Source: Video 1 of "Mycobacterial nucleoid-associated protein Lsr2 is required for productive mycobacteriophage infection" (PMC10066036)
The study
The authors use live-cell fluorescence microscopy to follow phages infecting Mycobacterium smegmatis, from binding at the cell surface to replication inside the cell, and test what the host DNA-binding protein Lsr2 does in infection.

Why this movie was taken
It belongs to the part on phage binding. A single M. smegmatis cell (presumably wild type mc2 155; the caption does not give the genotype) is filmed with a 100x objective, in what is probably a microfluidic chamber with flowing medium. Grey is phase contrast. Green is N-QTF, a probe that becomes fluorescent when cell enzymes build it into the outer mycolic acid membrane, so it reports new cell wall synthesis. Red is SYTOX Orange, a nucleic acid stain used to label particles of the phage Fionnbharth before they are added. In the described protocol N-QTF is supplied first and then continuously, and phages are given as a 1 h pulse; when each arrives on this movie's clock is not stated. One merged panel, 20 frames, 12 min apart, clock (h:min) 00:00 to 03:48. Scale bar 5 µm.

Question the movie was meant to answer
Where on the cell surface do phage particles attach, and how does this compare with where new cell wall is made?

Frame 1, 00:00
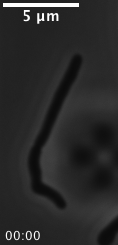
A mycobacterium grows by inserting new envelope at its poles. Work on *M. smegmatis* shows that the old pole usually elongates faster, while sidewalls inherit older material and a mid-cell septum makes the two new poles. Outside the membrane lie peptidoglycan, arabinogalactan and a waxy outer layer of mycolic acids, which a phage must bind and cross to inject its DNA. Antigen 85 mycolyltransferases build that layer by transferring mycolates from trehalose carriers. N-QTF mimics such a carrier and fluoresces once processed, so it should mark where the outer membrane is being made. Fionnbharth particles carry SYTOX Orange on their packaged DNA, so each adsorbed phage should appear as a spot. The test is whether phages settle on fresh poles and septa, on older wall, or without preference.

At this moment the bacterium shows neither N-QTF nor SYTOX signal, so the frame gives a baseline without detectable probe processing or bound phage. The phase-dark body is smooth, continuous and about 11 µm along its length, with no sign of lysis. That is long for one *M. smegmatis* cell, and it bends sharply twice, so it is probably late in its cycle or already contains septated daughters still joined. Phase contrast alone cannot show a septum, nor which tip is the old pole.

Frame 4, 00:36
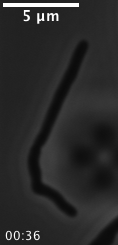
The bacterium is elongating from both ends while its middle stays unchanged, as expected for polar growth. Over 36 min each tip advances by roughly 0.9-1 µm in fairly even 12-min steps. The two bends and the segment between them hold their place, so the cell is not sliding and its older sidewall adds little visible length. Growth of about 16% implies a doubling time near 3 h, typical of healthy *M. smegmatis*.

The ends extend at similar rates, without the marked old-pole bias described in other work. Both poles may be active late in the cycle, or the body may hold joined daughters whose outer ends are both old poles; no septum or constriction is visible to decide this.

N-QTF remains undetectable even as new envelope must be forming, so its absence cannot mean synthesis has stopped; probably the probe has not arrived or labelling is still too weak. No SYTOX spots mark bound phage yet.

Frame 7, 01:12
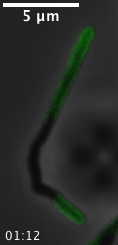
The bacterium is now processing N-QTF into its outer membrane, strongly at both ends and hardly at all across its bent middle. Signal is barely detectable near one tip at 01:00, then bright 12 min later. A neighbouring cell lights up too, supporting probe arrival rather than a sudden start of synthesis in this cell.

The tips gained only about 1.0 and 0.7 µm over the whole interval, yet the labelled zones span roughly 6.5 and 2.5 µm. N-QTF therefore marks more than wall added since the probe arrived. Mycolyltransferases probably remain active in recently built wall, or labelled lipid spreads laterally, though the sharp inner edge of the shorter zone argues against unrestricted spread. That edge could be an old growth boundary or a junction between joined daughters. The longer zone fades away from its tip, consistent with polar synthesis.

The dark middle coincides with the non-elongating, presumably older wall. No SYTOX-labelled phages are visible.

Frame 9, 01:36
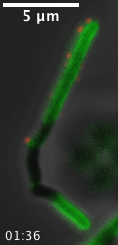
Fionnbharth particles are now attaching to the bacterium: none is visible at 01:24, but by 01:36 about nine SYTOX spots of uneven brightness line its edge. Most lie along the longer N-QTF-labelled arm, two of them close to its tip, and one sits at the adjoining bend. Several stand just outside the envelope, as expected if the DNA is still packaged in capsids held off the surface by long tails.

The bend with the phage acquired weak N-QTF label before the spot appeared, and a fainter narrow band marks the other bend. The middle is therefore not uniformly inactive; these may be septal or local wall-remodelling sites. Most of it remains dark and phage-free.

Binding thus begins on mycolate-processing wall, but the shorter arm is equally bright and has no visible phage. N-QTF labelling alone does not predict attachment, though few particles have bound and bright label could hide spots over the cell face. Both tips still advance, by roughly 0.5 µm, so adsorption has not stopped growth.

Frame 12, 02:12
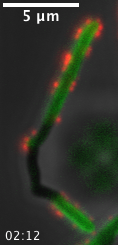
Fionnbharth now adsorbs heavily, and attachment follows mycolate-processing wall much more closely. Distinguishable SYTOX spots rise from about nine to 22 between 01:36 and 01:48, then more slowly to nearly 30, while total bound signal keeps climbing. Particles line both sides of the longer arm, surround its tip and cover the flanks of the shorter arm, so that arm's earlier lack of phage looks like early sampling rather than exclusion.

The unlabelled middle remains essentially free, while phages pile up at the adjoining bend with weak N-QTF signal. Binding is therefore not proportional to label intensity: newer or remodelled envelope may expose a receptor that mature wall masks. Several early sites become clusters that stay put, suggesting local receptor patches or firm binding.

The longer arm's tip has not advanced measurably since 01:36, while the shorter arm's gains roughly 0.3 µm, almost all of it by 02:00. Infection could be arresting growth, but timing alone cannot show this. N-QTF dips by about a fifth in both arms by 02:00; cells across the wider field of the companion movie dim together, so this is not a local loss of wall synthesis. Faint SYTOX signal over the longer arm may be out-of-focus phages rather than injected DNA.

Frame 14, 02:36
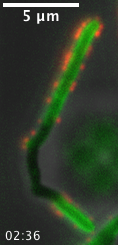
Elongation has stalled at both ends, yet the longer arm appears to be starting a septum. Neither tip advances measurably in 24 min. From 02:24 a narrow N-QTF band crosses the longer arm about 5 µm behind its tip, and it is about a quarter brighter than the wall on either side. Mycobacteria build envelope at septa as well as poles, so mycolate processing is probably continuing at a division site while lengthening has stopped. A local remodelling patch is also possible, since no constriction is visible. Infection could explain the arrest of the tips, but dye, light or medium stress could as well.

Both arms also brighten overall, but so do the neighbour, the surrounding haze and cells throughout the companion field. That shared rise more likely reflects probe supply or imaging than faster processing in this cell.

Fionnbharth still adsorbs in small numbers: single SYTOX spots join both flanks of the longer arm, including its inner end near the bend. The unlabelled middle between the bends again gains none, which strengthens the case that mature wall lacks an accessible receptor.

The brightest clusters on the longer arm and at the bend dim but stay in place. DNA ejection could do this, but bleaching or dye loss is equally plausible, and no SYTOX signal builds up inside the cell.

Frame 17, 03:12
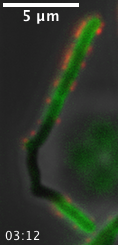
Adsorption has reached a plateau: Fionnbharth particles hold their positions along both arms and the adjoining bend, with no convincing new SYTOX spots over 36 min. The unlabelled middle stays free, so its exclusion persists for more than 90 min after the first binding. Fixed positions suggest firm attachment, with little sliding or release.

Total SYTOX signal about halves as most phage spots fade gradually, but one near the longer arm's tip stays bright. Asynchronous DNA ejection would fit, as would bleaching or dye loss, and no clear internal SYTOX signal appears to favour ejection.

The N-QTF band across the longer arm now stands out more sharply, almost half again as bright as the wall beside it. Its persistence at one position while both tips are still strengthens the case for a septum, though no constriction is visible. Elsewhere N-QTF falls by about a fifth to a quarter in both arms alike, and cells across the companion field dim together. The overall fall therefore says little about lipid turnover in this cell.

Elongation remains negligible, and the intact, phase-dark body shows no lysis.

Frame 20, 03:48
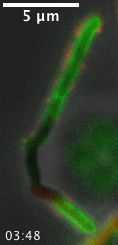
The phage-bearing cells are now probably expressing phage genes. This cell also appears in Supplementary Video 2, whose phage is a Fionnbharth-mCherry reporter. Diffuse signal in the SYTOX channel is therefore best read as mCherry made in the cytoplasm, which requires phage DNA to have entered. In the compartment with the shorter arm it is faint at 03:24, about 95 min after phages were first seen there, clear at 03:36 and roughly twice as strong by 03:48. A neighbour changes likewise. SYTOX entry through a damaged membrane is a weaker alternative: the body stays phase-dark and intact, and cells given another phage, BPs, show no comparable late rise.

By 03:48 a weaker signal also fills the longer arm, through its unlabelled inner end as far as the first bend. Only the segment between the bends shows no rise. The signal stops at both bends, so septa probably lie there and the body is at least three joined cells, of which the phage-free middle one shows no sign of infection. The longer arm bound phages first and carries more, yet lights up later and less; its larger volume may dilute the reporter.

Bound Fionnbharth spots keep fading in place, but one on the longer arm's flank nearly disappears by 03:24, so emptying or release does occur. No phages join the unlabelled middle. The N-QTF band in the longer arm persists.

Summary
*M. smegmatis* extends at its poles while older sidewall stays inert, and mycolyltransferases process N-QTF into the outer membrane. From 00:00 to about 01:12 the ends elongated by roughly 1.5 and 2 µm and the bent middle stayed fixed. N-QTF signal appeared by 01:12 along both arms, over more wall than growth since probe arrival could have made, so it reports recently built or remodelled envelope as well as new tip wall. Fionnbharth particles were first seen at 01:36, rose most steeply by 01:48 and kept joining in smaller numbers until about 02:36. They held fixed positions on both arms and on one weakly labelled bend, which suggests firm attachment. The longer arm's tip stopped advancing at about 01:36 and the shorter arm's at about 02:00; infection, dye, light or medium stress could each explain this. From 02:24 a transverse N-QTF band, probably a septum, formed in the longer arm. Phage spots faded in place, through DNA ejection, bleaching or dye loss. From 03:24 the compartment with the shorter arm, and by 03:48 the longer arm more weakly, filled with diffuse signal, probably mCherry expressed from the reporter phage. The segment between the bends showed no rise. The body kept its shape and no lysis was visible in this movie.

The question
Fionnbharth attaches mainly where the envelope is processing mycolates: along both N-QTF-labelled arms, around the longer arm's tip, and at the bend with weak label, probably a septal or remodelling site. The unlabelled middle stays almost free of phage. The frames at 02:12 and 02:36 show this best; 01:12 shows that the labelled zones existed before any phage was visible, and 03:48 shows that the exclusion lasts.

The movie answers clearly for this chain of cells but only partly in general. Spot number does not scale with N-QTF intensity, N-QTF marks more than newly grown wall, and spots over the cell face may be missed. Overall N-QTF brightness also rises and falls together across the companion field, so its pattern along the cell is more reliable than its level over time. Co-occurrence does not identify the receptor.

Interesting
1. Diffuse signal fills the two compartments that carry phages and stops at both bends, leaving the phage-free middle without a rise. The body is therefore probably a chain of at least three cells, and the middle one seems to escape infection (fairly confident). Supplementary Video 2 follows the same cell for longer: signal climbs for about two hours in both arms while they stay phase-dark, they lyse between about 05:48 and 06:48, and the middle stays intact without gaining reporter. A membrane dye and an unlabelled reporter phage would test the compartments and separate mCherry from SYTOX.

2. The shorter arm's compartment carries fewer and dimmer visible phages than the longer arm, yet its diffuse signal appears first and is stronger. Adsorbed number may not set the time of expression; one successful injection, cell volume or cell-cycle state could matter more (low confidence, one chain). Tracking phage DNA with a replication reporter across many cells would show which.

3. A transverse N-QTF band emerges within the longer arm after its tip has stopped, and no phage cluster forms on it. In Supplementary Video 2 the wall beyond this band collapses about an hour before the wall behind it, so a septum had probably closed by then (fairly confident). Septum building may thus continue after elongation stops, and receptor exposure and mycolate processing may be separable. Septal markers, receptor-binding protein probes and mycolate-synthesis inhibitors could test this.

